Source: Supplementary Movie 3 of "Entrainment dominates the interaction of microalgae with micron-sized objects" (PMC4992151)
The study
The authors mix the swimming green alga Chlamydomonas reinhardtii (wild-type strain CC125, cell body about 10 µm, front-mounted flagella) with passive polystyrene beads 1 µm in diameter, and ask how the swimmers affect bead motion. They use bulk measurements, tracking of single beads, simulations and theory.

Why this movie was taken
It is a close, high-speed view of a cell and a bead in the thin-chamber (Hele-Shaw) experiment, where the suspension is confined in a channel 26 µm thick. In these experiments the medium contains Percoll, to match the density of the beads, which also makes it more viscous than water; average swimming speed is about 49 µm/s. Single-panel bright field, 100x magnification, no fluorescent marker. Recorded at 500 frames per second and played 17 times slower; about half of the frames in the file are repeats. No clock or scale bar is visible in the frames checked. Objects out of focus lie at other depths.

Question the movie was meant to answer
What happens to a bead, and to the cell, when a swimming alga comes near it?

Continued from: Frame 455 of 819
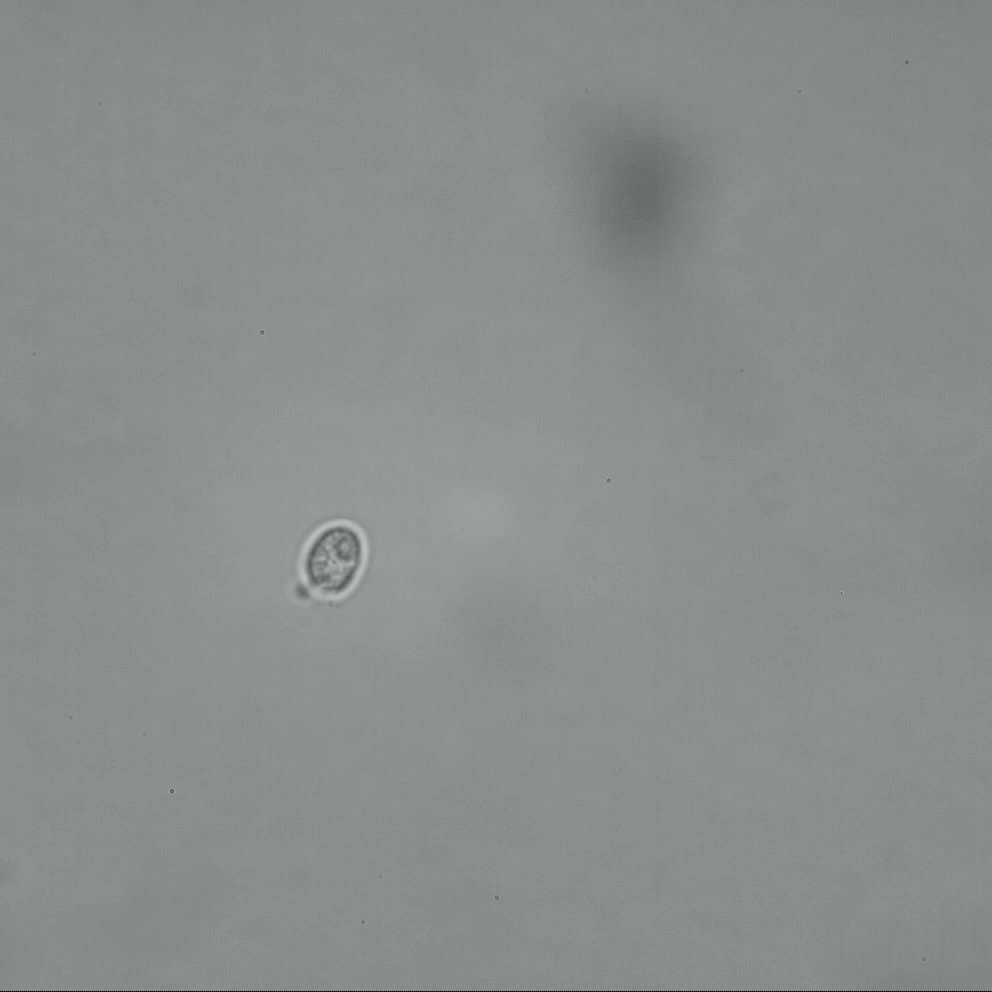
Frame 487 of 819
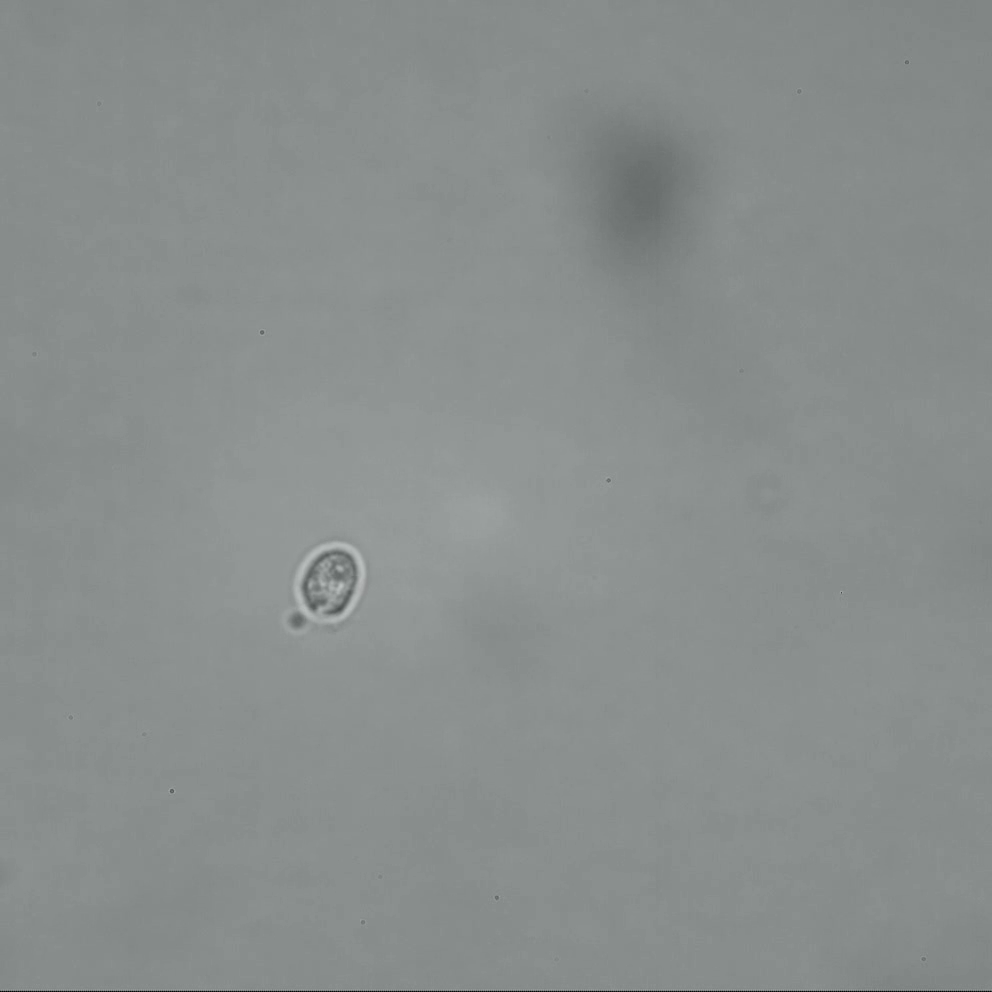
The alga carries the bead through about two more stroke cycles. Over about 32 ms the body gains roughly a third of its length, but not steadily: it surges, slips back by about 6% of its length, surges again, then creeps. During the backslip, fine traces project ahead of the anterior pole, probably flagella extended forward in recovery. In other work, Chlamydomonas also recoils during this phase (PMC4361863), because without inertia the body follows whichever way the flagella push.

The bead nearly stops or backs slightly during the backslip and joins the next surge, so the body's motion still sets its pace. By the end it lies slightly farther ahead of the anterior edge, by about a third of its diameter. That could be slight loosening from the surface, but body rocking, which increases as the cell begins to creep, could produce the same shift. The bead sharpens and then blurs as the presumed pyrenoid fades, which again fits rolling or a depth change. There is no release or avoidance.

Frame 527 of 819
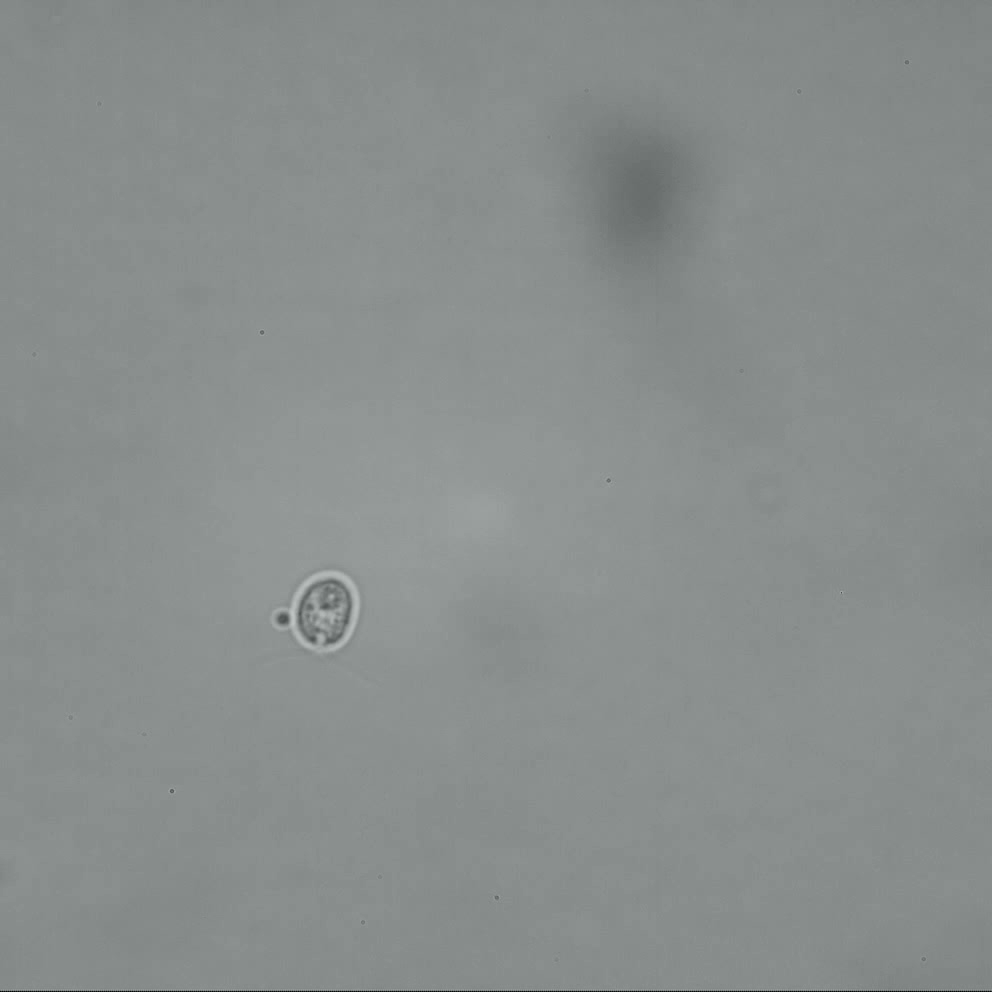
The alga throws the bead off its anterior pole, and the bead then slips back along the flank. For the first few milliseconds the cell only creeps and rocks by several degrees, which suggests that its two flagella have fallen out of step. The bead then shoots forward and outward by about a third of a body length in about 6 ms, roughly five times the cell's mean speed, while the body hardly advances. Neither the body's advance nor its rocking accounts for a forward throw, so a flagellum, by a strike or by the flow it drives, is the likely cause. The flagellum on the bead's side is not resolved at that moment.

The next surge of the body carries the bead rearward by nearly as much. A forward return follows during a backslip, and a second backward step with the next surge brings the bead to mid-body. That is expected if the power stroke sweeps fluid rearward past the body and the recovery stroke partly reverses it. The cell thus gains about 0.4 of its length over 40 ms and the bead almost nothing.

Firm adhesion now looks unlikely. At the end, two thin flagella spread from the anterior pole with the bead behind them, so it is not visibly attached to either. The cell keeps its course, and the bead still lies close to its side.

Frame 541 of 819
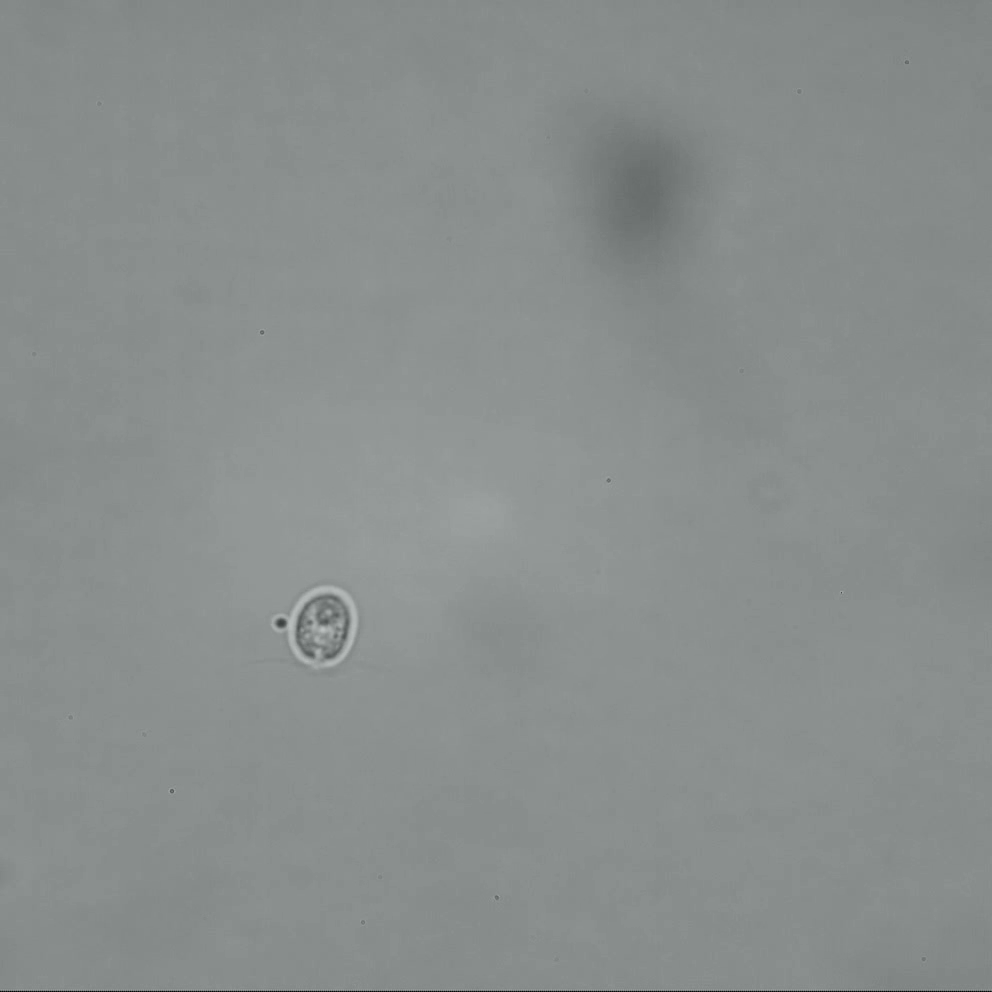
The bead is still losing its grip on the alga, but it has not been released. In about 14 ms the cell advances by roughly a fifth of its length, while the bead gains only about a third of that distance, so it slips slightly back along the flank, now level with mid-body. Its sideways distance from the cell hardly changes, so the swimmer still partly entrains it.

One full, synchronous stroke cycle is visible. The two flagella are spread from the anterior pole as the body moves forward, then fold and reach ahead of it as the body slips back by about 5% of its length, then spread sideways again as it surges. The bead retreats slightly with the backslip and moves forward with the second surge. Backward bead steps and body surges are therefore no longer linked: level with mid-body, behind the sweep of the flagella, the bead seems to follow the body surface more than the flagellar flow.

The bead also sharpens, probably through a small depth change. The cell's heading is nearly unchanged.

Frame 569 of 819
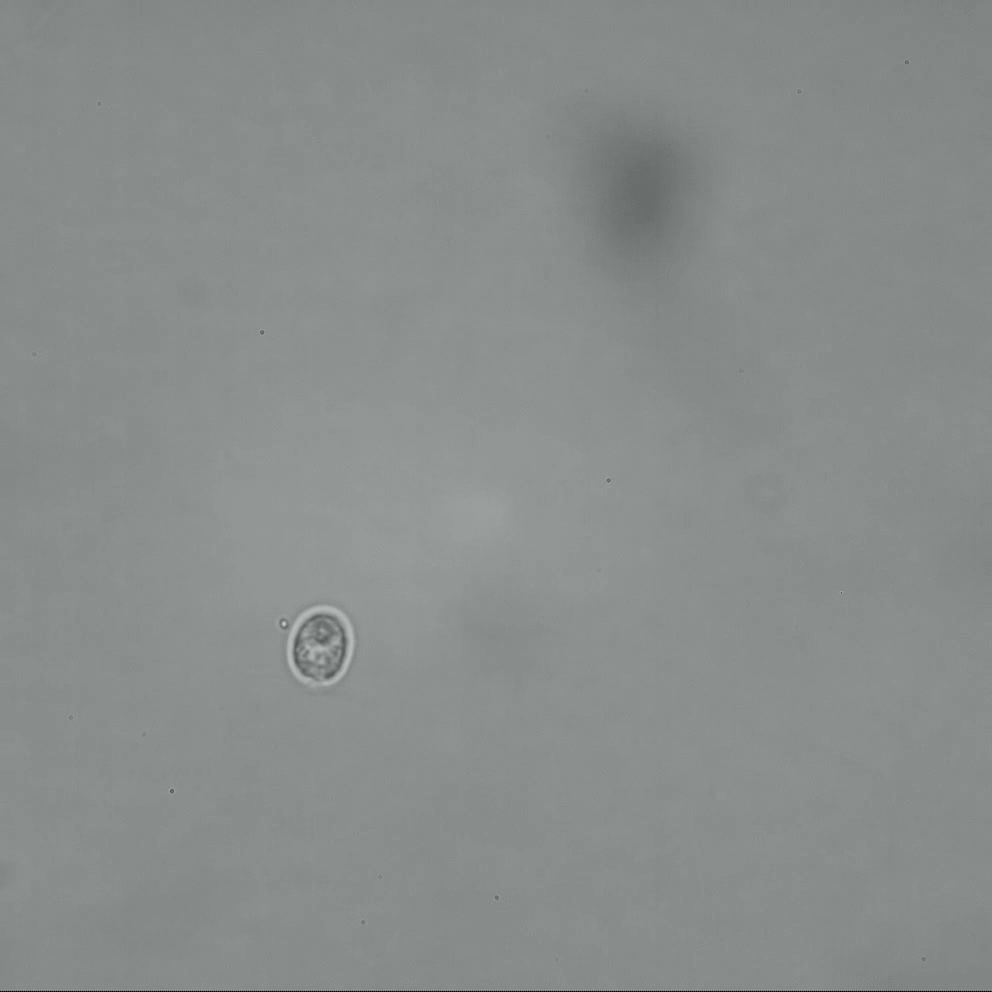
The alga's flagella fall out of step, and the rocking body shakes the bead while sliding past it. Early in the interval the flagellum on the bead's side is still folded forward in recovery while the opposite one is already sweeping back. The surges weaken, the body swings by up to about 8 degrees in 2 ms, and the cell still gains roughly a quarter of its length over about 28 ms without losing its heading. In other work such slips in synchrony occur spontaneously, rocking the cell without altering its course (PMC3973360), so the bead need not have provoked this one.

The bead moves back and forth by roughly a tenth of a body length, largely as its side of the body swings backward and forward. It makes almost no net progress, so it passes from mid-body to the rear flank, beside the presumed pyrenoid. It is thus still coupled to the nearby surface but is not carried by the body's net advance. It also lies slightly closer to the cell's axis, as expected if it follows the flow around the tapering rear.

The bead changes from a dark spot to a small ring, which suggests a shift in depth.

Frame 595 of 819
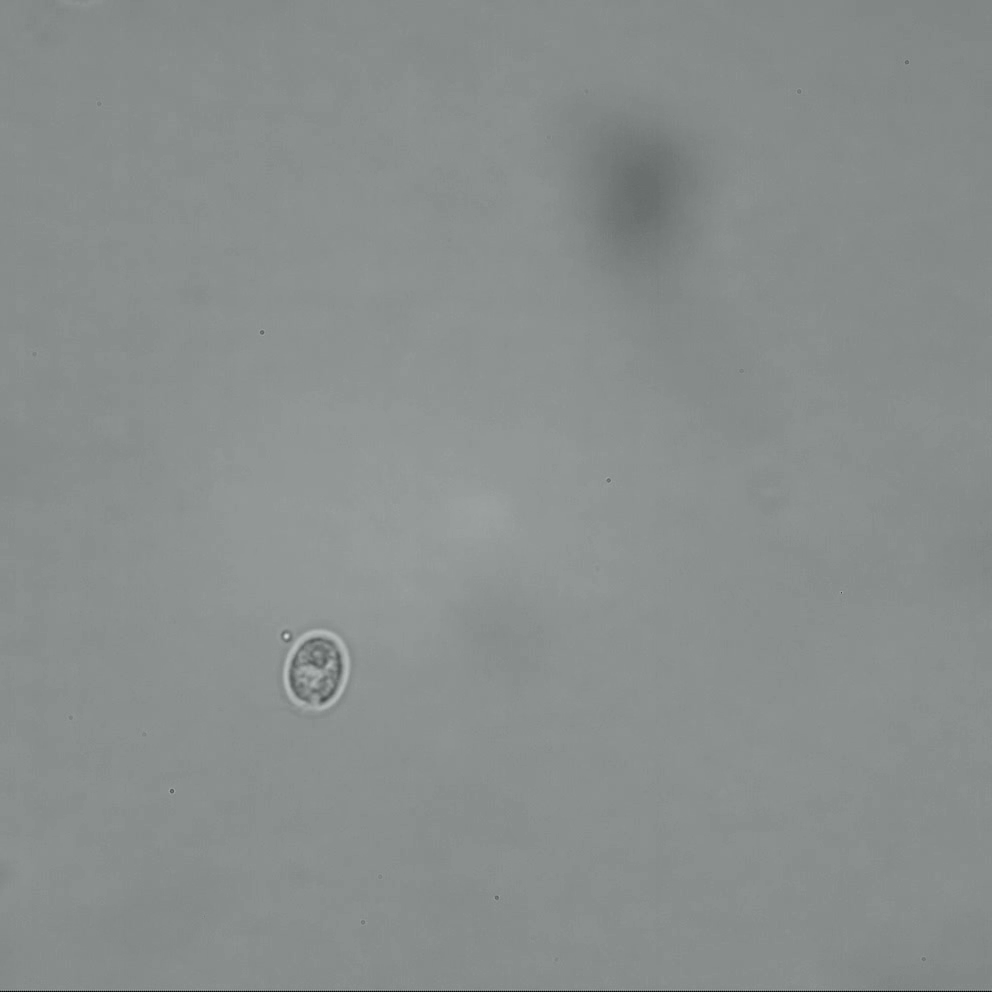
The alga is still towing the bead, now from its rear flank. Over about 26 ms the cell advances by roughly a third of its length and the bead by about half that distance. The bead therefore keeps falling behind, from beside the pyrenoid to nearly level with the posterior end.

The flagella are driving full strokes again, and the bead mirrors their rhythm: it backs up as the body slips back, moves forward with the main surge, retreats again during a second backslip while faint flagellar traces lie ahead of the anterior pole, then joins the next surge. This fits viscous coupling, since fluid close to the body moves with it but more slowly farther out. Steady slippage argues against firm attachment.

The bead also ends closer to the cell's axis, partly because the cell drifts sideways, but probably also because fluid converges behind the tapering body. The cell's heading is nearly unchanged.

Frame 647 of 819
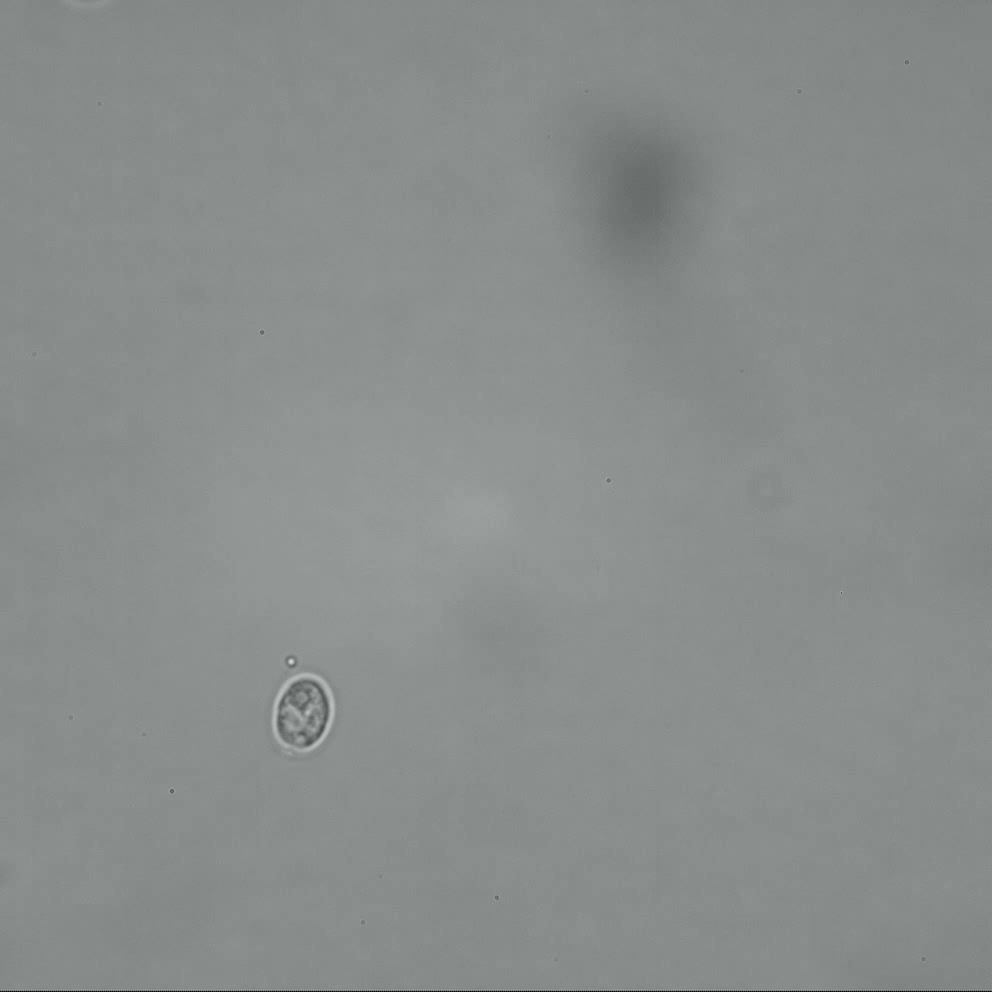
The alga is now shedding the bead into its wake, but the viscous tow holds as the bead passes the posterior pole. In about 52 ms the cell advances by roughly two-thirds of its length and the bead by about half that distance, the same share as while it lay at the rear flank. The bead drops from there to just behind the body, with a gap of about its own diameter opening between them.

The cell makes about four strong surges, with backslips of up to 7% of its length between them. The bead steps forward with each surge and backs up with each backslip, so the fluid trailing the body goes on pulling it. Faint traces ahead of the anterior pole in the slow phases are probably flagella reaching forward in recovery.

The bead also ends nearer the cell's axis by about its own diameter, as expected where flow closes in behind the body, though the cell's slight sideways drift contributes. The widening gap makes firm adhesion very unlikely. The alga neither turns away nor slows noticeably after losing its cargo.

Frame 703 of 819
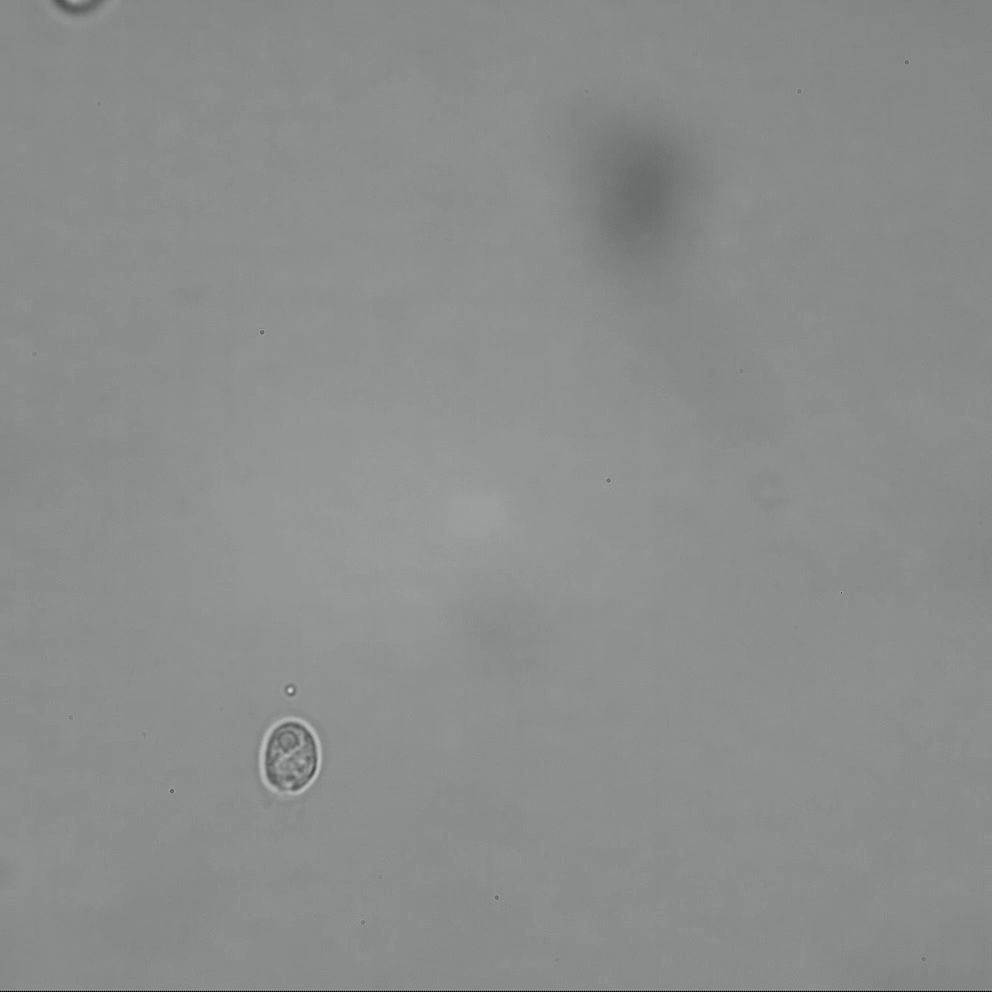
The alga goes on towing the bead from behind, although nothing visible links them. Over about 56 ms the cell advances by roughly two-thirds of its length and the bead by about 60% of that distance. The gap behind the posterior pole therefore widens to about twice the bead's apparent diameter. The tow has not clearly weakened.

The bead still follows the stroke rhythm. The cell first passes through a spell of weak, irregular strokes, then makes three full ones, each followed by a backslip. Flagella extend ahead of the anterior pole in the slow phases, probably in recovery. The bead steps forward and back with these strokes at a little over half the body's speed. Because viscous flow responds almost instantly to the moving body, the bead can share this rhythm without contact, but slower fluid away from the surface lets it lag.

The bead now lies almost on the cell's axis, mainly because the alga drifts and tilts slightly while the bead hardly moves sideways. Convergence of the wake is thus not needed to explain this latest alignment. The alga keeps swimming without avoidance.

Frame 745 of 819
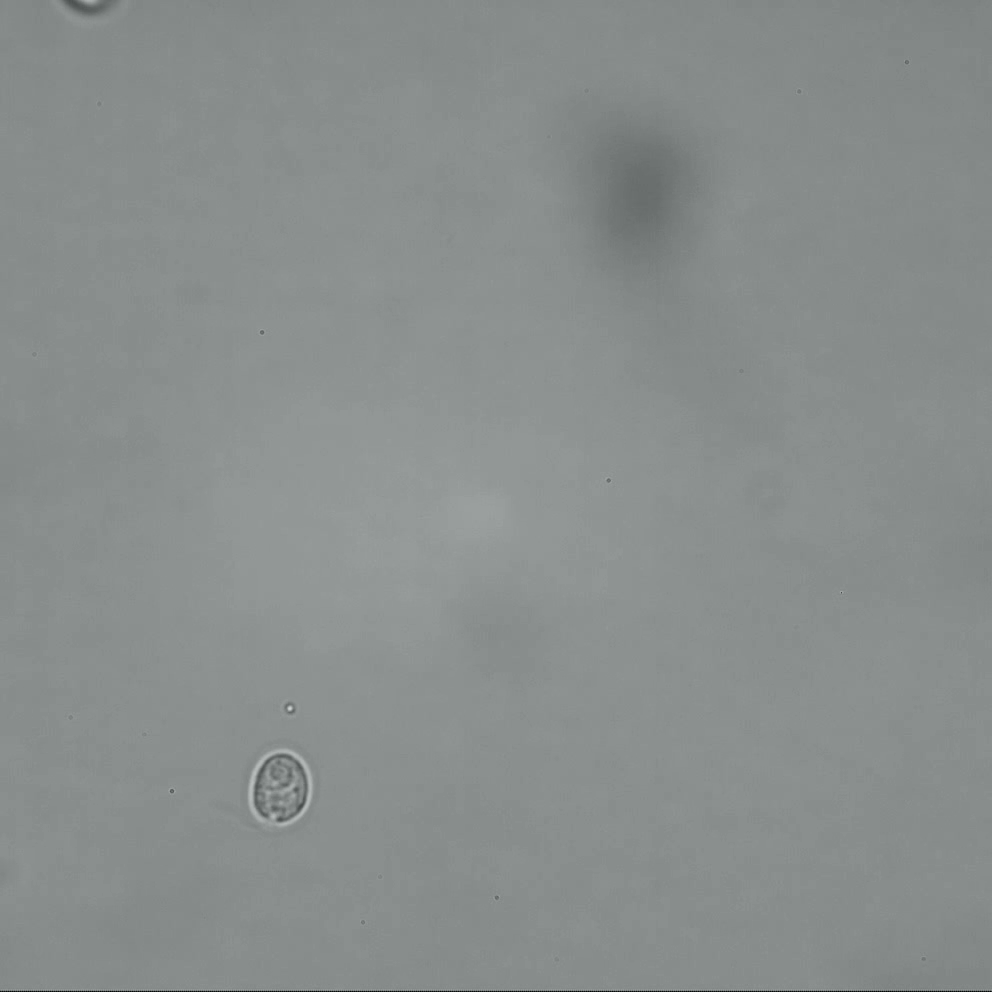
The alga still tows the bead at a distance, but is outrunning it. Over about 42 ms the cell advances by roughly half its length, at its usual pace, and the bead by a little over half that distance. The gap behind the posterior pole therefore widens to about three bead diameters.

The body makes three full strokes, slipping back by about 4 to 6% of its length between them while the flagella fold and reach ahead of the anterior pole. The bead follows each phase, including the backslips, with smaller steps, as expected if it rides in fluid that moves more slowly than the body. The tow shows no clear decay, probably because viscous flow falls off gradually with distance.

Toward the end the two flagella fall out of step: one is swept out to the side while the other still curls ahead. The uneven thrust starts to tilt and shift the body sideways, while the bead scarcely follows. That weak sideways coupling further argues against attachment.

